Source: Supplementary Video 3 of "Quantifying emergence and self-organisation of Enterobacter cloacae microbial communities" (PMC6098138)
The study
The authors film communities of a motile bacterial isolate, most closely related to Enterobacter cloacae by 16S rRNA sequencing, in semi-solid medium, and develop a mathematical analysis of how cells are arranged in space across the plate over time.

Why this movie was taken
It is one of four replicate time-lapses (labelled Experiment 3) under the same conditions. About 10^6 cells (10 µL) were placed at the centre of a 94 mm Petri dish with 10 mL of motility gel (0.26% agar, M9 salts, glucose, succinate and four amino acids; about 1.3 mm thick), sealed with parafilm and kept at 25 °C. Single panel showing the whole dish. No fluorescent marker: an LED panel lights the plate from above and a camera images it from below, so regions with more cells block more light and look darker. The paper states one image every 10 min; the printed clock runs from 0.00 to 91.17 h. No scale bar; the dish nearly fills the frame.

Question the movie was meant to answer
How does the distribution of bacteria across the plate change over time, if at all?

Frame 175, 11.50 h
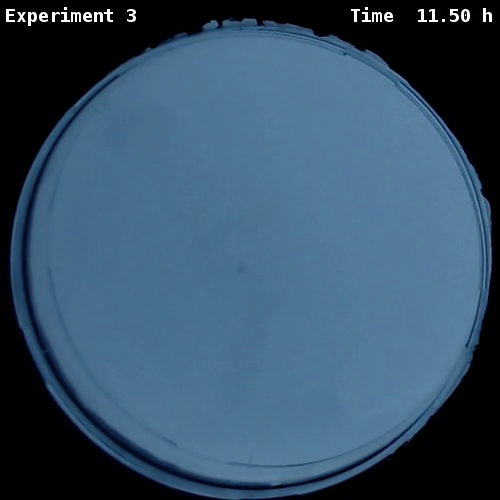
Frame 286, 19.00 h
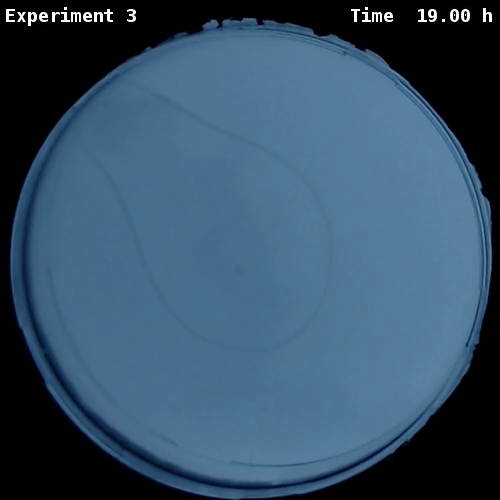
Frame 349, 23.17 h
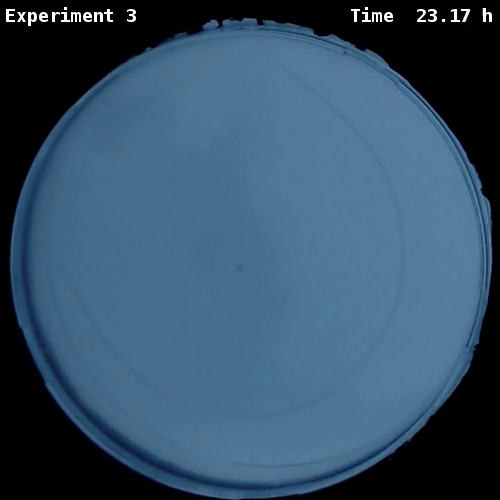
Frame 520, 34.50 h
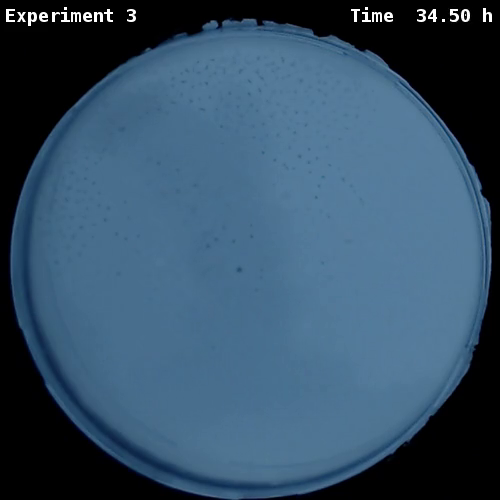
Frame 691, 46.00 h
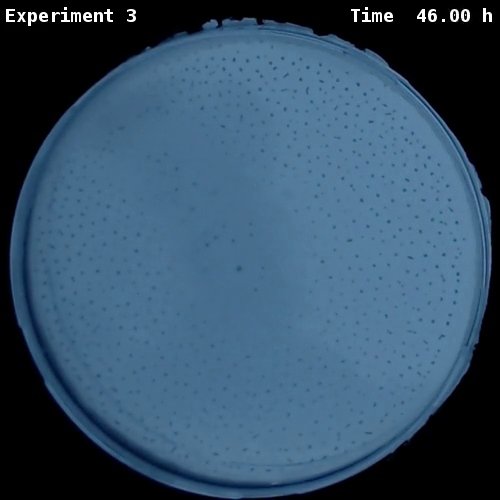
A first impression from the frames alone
The earliest, most crowded aggregation lies where the inward-curved flanks of the merged front swept. Seen: after the two fronts join (about 17 h), the shared outline has two concave flanks that straighten and sweep outward by about 23 h. Ten hours later, spots crowd first in the two sectors on those flanks, while the convex far half stays nearly bare until after about 39 h. Inference: cells advancing perpendicular to a concave front converge, so they should deposit more cells per area than an expanding convex front. Aggregation could then read out a density memory of the front's geometry. The notes offer a density threshold or relay but do not link it to front curvature. Simple proximity to the second population is a competing explanation.

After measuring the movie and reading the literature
Early bacterial clumps: no consistent front-curvature effect
Bacterial clumps do appear first beside the line joining the inoculation spot to a second growth patch, but being swept by an inward-curved front gave no consistent head start across four replicate plates.

Two tests the idea needs cannot be done here: calibrated cell density behind the band, and inoculating two points at chosen separations. What the movies allow is comparing when spots appear with how the front was curved where it passed; across four plates that does not support the idea.

The observation is largely real. In the main movie at 33 h the two flanks hold 7.2 and 2.7 spots per square centimetre against 0.2 in the far half. In all four movies the band joins a second upper-left patch, and 7 of 8 flanks precede the far half of their plate; Video 1's upper flank does not. The inward bend is slight and gone by about 19-20 h in the main movie, not 23 h.

Early spots are enriched on concavely swept ground in all four plates, 29% against 12% in main, but that ground lies beside the second patch. Once distance and band arrival are included, no plate of four shows an effect in the predicted direction whose interval excludes zero. The main movie goes the other way, Videos 2 and 4 sit at zero, and Video 1 is positive but too uncertain to exclude two hours. An artificial two-hour effect was recovered in three of four plates with the same model, so the negative result has fair, not full, power.

Some measurements favour the idea. At 20-35 mm from the second patch, concave ground is earlier in Videos 1 and 2 by about one and two hours; it is later in Video 4 and no different in main. Matched concave spots are earlier in 24 of 40, mostly through Video 1. In both favourable plates the concave spots lie on the one early flank, so curvature cannot be separated from a sideways bias. In main the more concave flank is the later one. Darkening behind the band has the predicted sign in all four but is faint and confounded.

A broad gradient describes the order better: onset rises with distance from the second patch and with band arrival in 4 of 4 plates. Neither wins everywhere, and Video 1 is barely predicted by anything. Why some regions mature first is unknown.

The paper describes centre-to-edge aggregation and does not discuss the second origin or sideways bias in the text read; its figures and supplement carry no timing map. The closest other paper opened, PMC8759663, studies spots from uniformly mixed cells. What remains is a modest, ordinary observation that clumping here starts off-centre.

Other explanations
1) Concave-front convergence (the finding): about 10% as a real contributor, less as main cause.
Against: effect of going from concave to convex (10th-90th percentile of curvature) given arrival and distance; prediction is positive: main -1.48 h [-2.97, -0.26] (opposite), Video 2 -0.11 [-0.83, 0.77], Video 4 -0.07 [-1.12, 0.93], Video 1 +1.09 [-1.72, 4.73]. Adding curvature to arrival and distance changes blocked R2 by +0.01, -0.05, 0.00, -0.01 for main, Videos 1, 2, 4. Path-integrated ray divergence adds nothing. At 20-35 mm from the second population, concave v convex: main 33.9 v 33.4 h (p=0.24), Video 4 28.4 v 27.1 (p=0.025, opposite); Video 4 at 50-65 mm also opposite (p=0.047).
For, and not hidden: raw enrichment of early spots on concave ground in 4 of 4 (29 v 12%, 31 v 11%, 15 v 11%, 15 v 5%). At 20-35 mm, Video 1 30.6 v 31.5 h (p=0.016) and Video 2 31.4 v 33.3 h (p=0.027) go the predicted way. Matched for distance and arrival, concave spots are earlier in 24 of 40 pooled (main 6/12, Video 1 10/14, Video 2 4/5, Video 4 4/9); these are neighbouring spots, not independent, and in Videos 1 and 2 concave spots lie on the early flank only, so the sideways bias is confounded. With an earlier, noisier curvature map, curvature raised Video 1's blocked R2 from 0.23 to 0.29 and Video 4's from 0.31 to 0.33 over arrival plus position; with the smoother map it does not (0.15 to 0.11; 0.38 to 0.38).
Power: an injected 2 h effect was recovered with an interval excluding zero in 3 of 4 plates given arrival and distance, 4 of 4 given arrival and position. Curvature ALONE has negative blocked R2 even after injection, so that statistic is not evidence either way. Video 1 cannot exclude a 2 h effect.
2) More cells left behind the band: about 15%, untested. Post-band darkening correlates weakly with concavity (rho -0.27, -0.22, -0.12, -0.13, the predicted sign), but it is uncalibrated, small and mixed with static patches. Band strength given distance and arrival: partial rho with onset -0.04, -0.22, -0.03, -0.09.
3) Fixed delay after band passage: not alone; main's flanks have median delays 11.8 and 17.4 h.
4) Detection artefact: unlikely; half-maximum onset agrees.

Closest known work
Nearest: PMC6098138 (opened; source): the same plates; band followed by centre-outward aggregation; no front geometry or second origin. PMC8759663 (opened passages): E. cloacae spots from cells mixed uniformly in gel, with density-dependent loss of motility; no front-imposed order. PMC6448878 (opened passages): bands of E. cloacae complex isolates in the same gel recipe at near-constant speed; those bands do not break into spots. PMC8536744 (opened passages): inoculum size alters E. coli bands; no aggregates. Left as new: only the off-centre, side-biased order of clumping in these four plates, and a largely negative curvature test. Searches returned nothing linking clump timing to front concavity; classic E. coli spot-pattern papers were not retrieved, so unchecked.

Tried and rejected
First curvature map: spurious concavity at edges; replaced by restricted and spline-smoothed maps. Injection with shuffled residuals ignored spatial clustering; repeated with real residuals and block bootstrap, which lowered the apparent power. Curvature-alone blocked R2: dropped as evidence, since an injected effect also leaves it negative. Video 2 as a no-concavity control: dropped, because its fitted profile is convex or straight but 15 of its lower-left spots sit on locally concave ground. Moving the second-population point by 6 mm: distance effect given curvature stays (partial rho 0.28-0.72), curvature given distance -0.33 to 0.01. Post-band darkening: unsuitable as cell density. Could not be run: calibrated density, controlled two-point inoculation.

